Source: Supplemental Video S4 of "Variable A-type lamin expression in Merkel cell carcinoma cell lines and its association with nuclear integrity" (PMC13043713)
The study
The authors compare nuclear lamins and nuclear envelope integrity in human Merkel cell carcinoma cell lines that are positive (MKL-1, MKL-2) or negative (MCC13, MCC26) for Merkel cell polyomavirus, using fixed-cell staining, expression measurements and live imaging.

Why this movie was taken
It is part of the live imaging of nuclear envelope integrity. It shows MKL-1 cells, a virus-positive line that grows non-adherent, 24 to 48 h after transfection with a construct encoding EYFP fused to a nuclear localization signal (NLS-EYFP). This fluorescent protein is imported into the nucleus, so where its signal lies in the cell reports on whether the nuclear envelope is closed. Only transfected cells fluoresce. Single merged panel: differential interference contrast in grey, NLS-EYFP in green. Widefield microscope, 20x objective, one image per minute, 120 frames; the counter at top left runs from 0 to 119 and matches minutes. No scale bar is given.

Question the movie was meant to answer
What happens over about two hours to the NLS-EYFP signal and to the appearance of the cells, and what does this say about their nuclear envelope?

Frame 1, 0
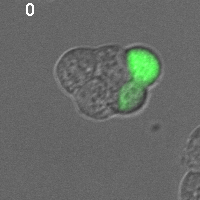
These are MKL-1 Merkel cell carcinoma cells, which grow in suspension as rounded, tightly attached clusters, and cells of this tumour type typically have large nuclei and little cytoplasm. In a transfected cell, importins carry NLS-EYFP through the nuclear pores, and the closed double membrane, supported by the lamina, keeps it concentrated inside. If the envelope tears, the reporter should spill into the cytoplasm within minutes and be re-imported once the gap is sealed. If the plasma membrane fails too, the reporter should leave the cell altogether. The movie tests whether this barrier holds in unperturbed cells.

At the start, the cluster holds several unlabelled, granular cells with smooth outlines, and fluorescence is confined to two adjoining lobes at its edge. One lobe is intensely and almost evenly filled, with a fairly sharp limit, as expected for a nucleus retaining its reporter. The other is several-fold dimmer and has small darker patches, which may be nucleoli or other structures that exclude the reporter. The notch in the outline suggests two neighbouring cells expressing different amounts. However, the signals meet at a neck, so the dim lobe could instead be cytoplasm of the same cell that already contains escaped reporter. One frame cannot separate these, but linked changes in the two signals would help.

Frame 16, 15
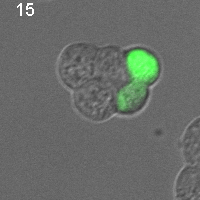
The barrier around the bright compartment holds through these 15 minutes: the NLS-EYFP stays concentrated there, and the neighbouring lobe stays several-fold dimmer without the linked fall and rise that a new rupture should give. The bright signal is close to display saturation, so a small loss could be missed.

Free EYFP crosses a cell in seconds, so a step in brightness lasting this long means something separates the two pools, either plasma membranes between two cells or a nuclear envelope within one. The dim lobe remains mottled and is somewhat brighter at its far end, which is not the gradient expected from reporter leaking in at the neck. That slightly favours a second, weakly expressing cell, but local thickness could also explain it.

The unlabelled neighbours shift their granules and round up, deepening the clefts between them, probably through cortical actomyosin tension and small changes in adhesion. They stay attached and smooth-edged, with no sign of blebbing or lysis.

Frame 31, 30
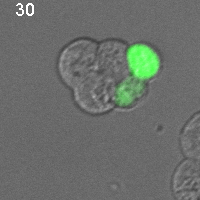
Both reporter pools stay confined, so the nuclear envelopes show no sign of rupture through minute 30. The bright NLS-EYFP compartment keeps its intensity, within the limits of display saturation, and the dim one neither fills nor drains. The only abrupt change, after minute 28, is a focus shift that also flips the cell-edge contrast, so the sharper outlines are not a cellular response.

The new focal plane does clarify the anatomy. The bright pool is a smooth, closed oval that ends sharply against the dim lobe, so the earlier neck was probably mostly out-of-focus light. The dim pool stops short of its cell's outer edge, leaving a thin unlabelled margin. Escaped reporter should spread through the cytoplasm to the plasma membrane, so this favours a second intact nucleus, in a neighbour that probably expresses less reporter. Its darker patches fit nucleoli, though this remains unproven without a nuclear marker.

The unlabelled neighbours remain attached and smooth-edged, without blebbing.

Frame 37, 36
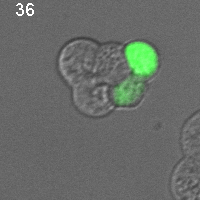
Both reporter pools remain confined, so the NLS-EYFP still gives no evidence of nuclear envelope rupture. The bright pool keeps its sharp border, and the dim one neither fills nor drains.

The weakly labelled cell offers a useful test of which membrane confines its reporter. Its outer surface changes from a rounded contour to a flatter, more angular one, while the NLS-EYFP keeps its oval shape and does not extend into the unlabelled margin. Plasma membrane and reporter boundary therefore move partly independently, strengthening the case for a closed nucleus within thin cytoplasm. The surface change probably reflects cortical tension or altered adhesion. The darker patches in this pool do not persist as fixed shapes, so my earlier nucleolus interpretation is weaker.

In the adjacent unlabelled cell, granules repeatedly rearrange and end as a coarse, bracket-shaped cluster. Organelle movement or slight focus drift could explain this; without a DNA marker, it cannot be read as mitosis. The cluster stays attached, without blebbing or lysis.

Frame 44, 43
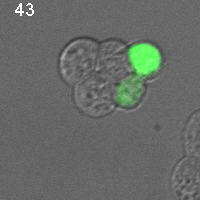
Both reporter pools stay confined while their cells change shape, so this interval adds mechanical movement but no sign of nuclear envelope rupture. The brightly labelled cell shifts slightly outward and its NLS-EYFP compartment becomes rounder, yet no signal spreads into its margin and the weaker pool does not brighten in step. By minute 43 its cell edge curves in beneath the bright compartment, forming a clearer cleft with the weakly labelled cell. This strengthens the two-cell reading: each probably has its own nucleus and a different reporter level.

The weakly labelled cell loses its angular corner and rounds up again within a few minutes, so that flattening was reversible, as expected from fluctuating cortical tension or adhesion rather than damage. Its mottling keeps changing.

In the adjacent unlabelled cell, the bracket-shaped granule cluster disperses within about two minutes, which fits transient organelle movement or focus drift, not a lasting change of state. All the cells remain attached, without blebbing or lysis.

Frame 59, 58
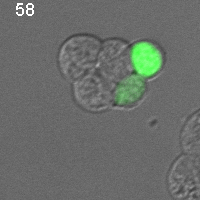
Both nuclei change shape while keeping their contents, so their envelopes appear to deform without opening. The brightly labelled compartment goes from rounded through a briefly angular form to a smooth oval, and by minute 58 a clearer unlabelled rim separates its outer side from the cell edge. Escaped NLS-EYFP should fill that rim, so its darkness supports a closed nucleus inside thin cytoplasm, although near-saturated display could hide a small loss.

The weakly labelled compartment narrows from an oval to a lemon shape, its tip pointing to the contact with the unlabelled neighbour. Its signal neither spreads past the tip nor rises in step with the bright pool. Pressure from neighbouring cells, cytoskeletal forces or nuclear rotation could produce these shapes. Such pliability would fit a soft lamina, but the movie does not measure stiffness.

The unlabelled cells keep rearranging their granules but stay attached, without blebbing or lysis.

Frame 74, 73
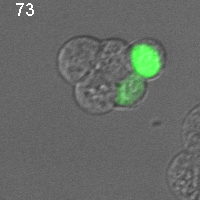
The brightly labelled cell gains visible cytoplasm around its nucleus while the nuclear envelope still holds. From about minute 66 a crescent widens between the NLS-EYFP oval and the outward-facing cell edge, as the compartment draws in slightly and the cell surface stays rounded. The crescent stays dark, although reporter released by a rupture should fill it quickly. Cortical or cytoskeletal forces probably shift or turn the nucleus within the cell, but a small focus change could contribute.

The weakly labelled compartment loses its lemon shape and becomes blockier where it meets the unlabelled neighbours. By minute 73 its reporter is less even, brighter toward those contacts and weaker around a ring-like feature. A nucleolus, a fold or an overlying organelle could cause this. It looks like redistribution within the same boundary, since the outer margin does not fill and the bright pool shows no matching loss.

The lower unlabelled neighbour develops coarser granules but stays attached, without blebbing or lysis.

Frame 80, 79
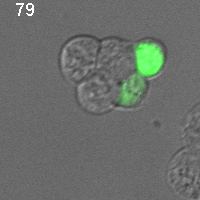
The brightly labelled nucleus is being reshaped where it faces the unlabelled neighbour, and its envelope still appears to hold. From about minute 75 its inner side straightens, turning the tilted oval into a D, while the nucleus moves back toward the outer surface and narrows the crescent of cytoplasm that had opened earlier. That crescent was therefore a reversible shift in nuclear position. Over the same minutes the notch between this cell and the neighbour becomes shallower, so the two cells are probably pressing together more closely, flattening the nucleus by contact or cortical tension.

A faint fringe of NLS-EYFP appears at the inner upper corner by minute 79. It could be a small bulge, thin nuclear edge, slight focus drift or the start of a local leak; the rest of the rim has not filled, so rupture is not shown.

The weakly labelled compartment becomes narrower and more mottled, and its outer margin stays dark. No cell blebs or lyses.

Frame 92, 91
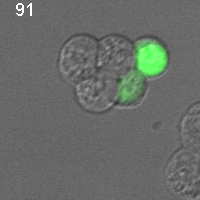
The brightly labelled nucleus gives the first plausible sign in this movie that its envelope is opening, but most of the interval shows only a local change. Between minutes 79 and 90 the NLS-EYFP fringe at its inner upper corner roughly doubles in brightness while the remaining cytoplasmic rim stays dark. Freely leaking EYFP should reach all the cytoplasm within seconds, so a nuclear bulge or thin nuclear edge explains this phase at least as well as a small hole, unless cytoplasm elsewhere is too thin to show it. At minute 91 the signal first spreads along the top of the cell as a dim crescent, which fits the start of a real leak. Saturation hides any modest nuclear loss.

The bright compartment changes from a D to a nearly round shape, while the adjoining unlabelled neighbour domes up and the cleft between them deepens again. The flattening was therefore reversible, and pressure may have eased; whether it caused a leak is unknown.

The weakly labelled pool does not brighten in step and its outer margin stays dark, supporting separate cells. No cell blebs or lyses, and the retained crescent suggests an intact plasma membrane.

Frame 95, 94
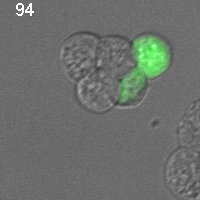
The brightly labelled nucleus now loses its barrier and the whole cell changes with it. NLS-EYFP pours into the cytoplasm over about three minutes: by minute 92 it surrounds the nucleus, by minute 93 the sharp nuclear border blurs, and by minute 94 reporter fills almost the whole cell. The former bright compartment falls below saturation as its surroundings rise, the linked change expected when one pool empties into another.

Over the same minutes the cell enlarges. Its outline moves outward and its labelled footprint grows by about a fifth between minutes 91 and 93, although reporter now marking cytoplasm adds to that figure. Its transmitted-light edge contrast roughly halves while neighbouring edges change much less, so a general focus change does not explain it. Water entry diluting the cell, as in early necrotic injury, would fit; a change in the cell's height could contribute. Mitotic envelope breakdown could also disperse the reporter, and without a DNA marker it is not excluded.

The centre remains brightest, perhaps from incomplete mixing, residual retention or thickness. The reporter stops at the cell edge, so no gross loss across the plasma membrane is evident. The weakly labelled neighbour does not brighten and keeps its dark margin, supporting separate cytoplasms.

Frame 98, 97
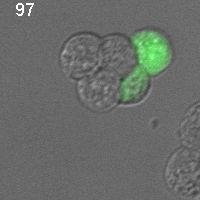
The brightly labelled cell's nuclear barrier remains open or leaky three minutes after the main release: NLS-EYFP still fills the cell to its surface, with no sign yet of clearing back into the nucleus. The dimmer cytoplasm toward the unlabelled neighbour can be told from a brighter, rounded zone on the outward side, where the nucleus was. Both regions dim together, so the difference is not re-import. Freely mixing EYFP should even out in seconds, so a partial envelope, nuclear binding or simply a thicker part of the cell could keep this zone brighter. This does not separate local rupture from mitotic breakdown.

The cell enlarges a little further and bulges outward as its unlabelled neighbour narrows and domes. Its transmitted-light edge stays fainter than before the release while the neighbours keep firm outlines, so swelling and dilution remain a serious explanation alongside changing cortical tension. Its signal stops at a smooth edge, with no blebbing or abrupt loss, so the plasma membrane has not burst, but a small leak cannot be excluded.

The weakly labelled nucleus becomes a fuller oval but keeps a dark, though narrower, margin, so its envelope still appears closed.

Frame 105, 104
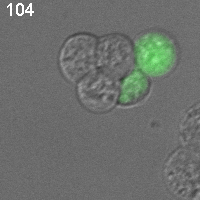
The brightly labelled cell loses the last trace of its nuclear compartment, rounds into a near-sphere and becomes optically fainter. Between minutes 97 and 104 the brighter zone fades into the surrounding cytoplasm, leaving NLS-EYFP almost even, with no sign of re-import. Meanwhile the broad corner against the unlabelled neighbour retracts, their contact shortens and the footprint grows by several percent more.

Sustained dispersal with rounding can accompany mitotic entry, when cells also swell by about 10 to 30% in volume (PMC7423972). However, this cell's transmitted-light edge keeps fading while its neighbours stay distinct, which fits a swelling, diluting cell in early death better. No chromosomes or spindle can be identified, so mitosis and unrepaired rupture remain possible.

The reporter summed over the cell falls by about a tenth, after it had already filled the cytoplasm, so redistribution alone no longer explains the dimming. The weakly labelled nucleus brightens rather than fades, which argues against bleaching. Slow escape, acidification that dims EYFP, or optical effects could contribute. The edge stays smooth, without blebs.

The weakly labelled nucleus pushes a small lobe toward the lower unlabelled cell, yet its outer margin stays dark: it deforms without evident leakage.

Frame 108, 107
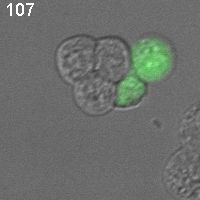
The brightly labelled cell remains without a working nuclear barrier about 13 minutes after the main release. NLS-EYFP still extends to the surface of a nearly spherical cell, and no sharp-edged nucleus re-forms. The delay alone does not identify the cause: in lamin A/C-deficient mouse fibroblasts, nuclear signal recovers with half-times near 13 minutes in a fast group and 67 minutes in a slow one (PMC4962089). The cell's transmitted-light outline keeps fading to a thin ring while its neighbours stay crisp, which continues to favour swelling and dilution.

By minute 107 the reporter is slightly dimmer toward the top of the cell and brighter at the centre and opposite side. Cell thickness, focus or a large organelle mass could explain this shallow gradient, so it is not evidence of re-import; the finer patchiness comes from the transmitted-light image.

The weakly labelled nucleus broadens from an elongated oval into a wedge, while its cell's outer surface flattens and forms a corner. Cortical tension or contact forces probably reshape both. The unlabelled margin narrows but stays dark, so this envelope still appears closed. Neither labelled cell blebs or abruptly loses signal, so neither has burst.

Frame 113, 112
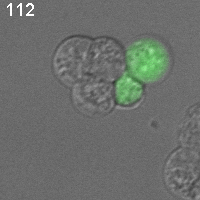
The brightly labelled cell stays in its dispersed state about 18 minutes after the main release: NLS-EYFP fills the sphere almost evenly and no nucleus re-forms. Small dark specks toward the unlabelled neighbour are granules in the transmitted-light image, not gaps in the reporter. The cell's own outline is now a faint ring beside firmly outlined neighbours, as expected if it has taken up water. It neither elongates nor forms a furrow, so there is no sign of division. Many human cells need longer than this between envelope breakdown and anaphase, so mitosis is not excluded, but the ghost-like outline fits early death better.

The weakly labelled nucleus provides the contrast within the same cluster. It draws in its lower tip over two to three minutes, changing from a wedge to a compact shield shape, and by minute 111 its cell's angular outer surface has rounded again. Its reporter brightens as it compacts, probably because the nucleus becomes thicker, and the narrow margin stays dark, so this nucleus again probably deforms without opening. Deformation alone is therefore not enough to rupture it.

The unlabelled cells rearrange their granules, and the cleft between the upper two becomes shallower. No cell blebs or bursts.

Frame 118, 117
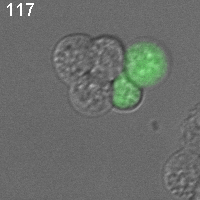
The brightly labelled cell shows no nuclear recovery about 23 minutes after the main release: NLS-EYFP still extends to its smooth edge, and no sharp-bordered compartment re-forms. The cell stays nearly spherical, without elongation or a furrow. Its footprint is no smaller and its transmitted-light outline remains a faint ring, so the swollen, diluted state persists instead of reversing. The granules seen inside it in transmitted light move within minutes and leave no matching gaps in the reporter, so they are not evidence of chromosomes.

The unlabelled neighbour rounds up beside it. From about minute 114 a dark junction appears where the three unlabelled cells meet, and by minutes 115 to 117 this neighbour's border with the labelled sphere is more distinct. Cortical tension or weaker adhesion probably drives this, with some contribution from focus.

The weakly labelled nucleus softens from a shield to a fuller oval within its cell's rounded outer surface. Its margin stays dark, so its envelope still appears closed. Neither labelled cell blebs or abruptly loses reporter, so neither has burst, though this does not prove that the swollen cell's plasma membrane is fully tight.

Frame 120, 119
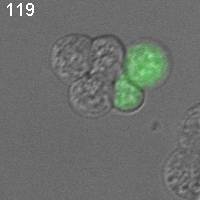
The brightly labelled cell ends the movie without a working nuclear barrier, about 25 minutes after the main release. NLS-EYFP still occupies nearly the whole sphere, and no sharp-edged nucleus, elongation or furrow appears. The faint ring just outside the signal is probably the cell's own edge, which has lost more than half its contrast since minute 91 while neighbouring edges stay firm. It lies slightly farther from the reporter than before, through optical displacement or a reporter-poor rim. The reporter summed over the cell has fallen by about a fifth since minute 95. Swelling, loss of contrast and slow signal loss together fit early necrotic death best. Mitosis and unrepaired interphase rupture are not excluded, because recording stops before recovery, division or lysis could decide.

The weakly labelled nucleus keeps its shape and dark margin, so its envelope still appears closed. Over the two hours, one of two labelled nuclei lost containment while the other deformed repeatedly without evident leakage.

The unlabelled cells rearrange their granules, and the border between the upper two sharpens by minute 119, probably through rounding or adhesion changes plus some focus drift. No cell blebs or bursts, although that does not show that the swollen cell is viable.

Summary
NLS-EYFP is imported through nuclear pores, and a closed envelope keeps it inside. In this MKL-1 cluster two adjoining cells were labelled, one strongly and one weakly. From minute 0 to about 78 both nuclei kept their reporter while they deformed. The bright one shifted, became oval, opened a dark crescent of cytoplasm (66 to 73) and flattened against a neighbour (75 to 79). A faint fringe of reporter appeared at its inner corner at 78 to 79 and stayed local until it spread along the top of the cell at 91. Between 91 and 94 the reporter poured into the cytoplasm. In the same minutes the cell enlarged and its transmitted-light edge faded. A brighter zone lingered at 97 but had faded by 104, as the cell became nearly spherical. By 119 the labelled footprint was about 40% larger than at 91, the outline was a faint ring beside firmly outlined neighbours, the summed reporter had fallen by about a fifth since 95, and no nucleus had re-formed. The weakly labelled nucleus changed shape and brightness without an evident release, although its dark margin became narrow. No cell blebbed, divided or burst.

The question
The movie shows clearly that one of two labelled nuclei lost containment: compare minute 43 (sharp nuclear pool), 91 (dim crescent), 94 (reporter throughout the cell) and 104 to 119 (no return). It also shows what happened to the cell: it swelled or spread in profile, rounded and lost optical contrast while its neighbours did not. Together these changes fit irreversible rupture with early necrotic death best. The companion MKL-2 recording supports this: a cell there loses its nuclear pool, most of its reporter disappears within about ten minutes, and its outline fades and balloons. In the companion MCC13 recording, by contrast, a nucleus empties and refills repeatedly. Mitosis is less likely: human cells usually swell by only 10 to 30% in volume at mitotic entry (PMC7423972), but it is not excluded without a DNA marker. Slow repair is not excluded either, since recording stops about 25 minutes after release and some ruptured nuclei recover with half-times near an hour (PMC4962089). Which failed first, the nucleus or the cell's ion and water balance, cannot be told. One cell gives no frequency.

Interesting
1. The release had two phases, a local fringe from about 79 to 90 and then spreading from 91. Because the remaining rim stayed dark, the first phase could be a nuclear bulge that later burst rather than a small leak. Confidence is moderate. Confocal imaging with a DNA marker and labelled lamin and pore proteins would test it.

2. Enlargement and loss of edge contrast began with the rapid release, not later. Loss of contrast is fairly certain; the gain in volume is inferred from a flat image, and reshaping or height changes could add to it. Three-dimensional volume measurement, a membrane-impermeant dye, a mitotic marker and longer recording would separate death from mitosis and show which barrier fails first.

3. Strong deformation was tolerated by the weakly labelled nucleus, and the bright nucleus leaked soon after flattening against a neighbour. Contact pressure may contribute without being sufficient, or the timing may be chance. Confidence is low. Comparing clustered with dissociated cells, with and without myosin inhibition or altered lamin levels, would test it.

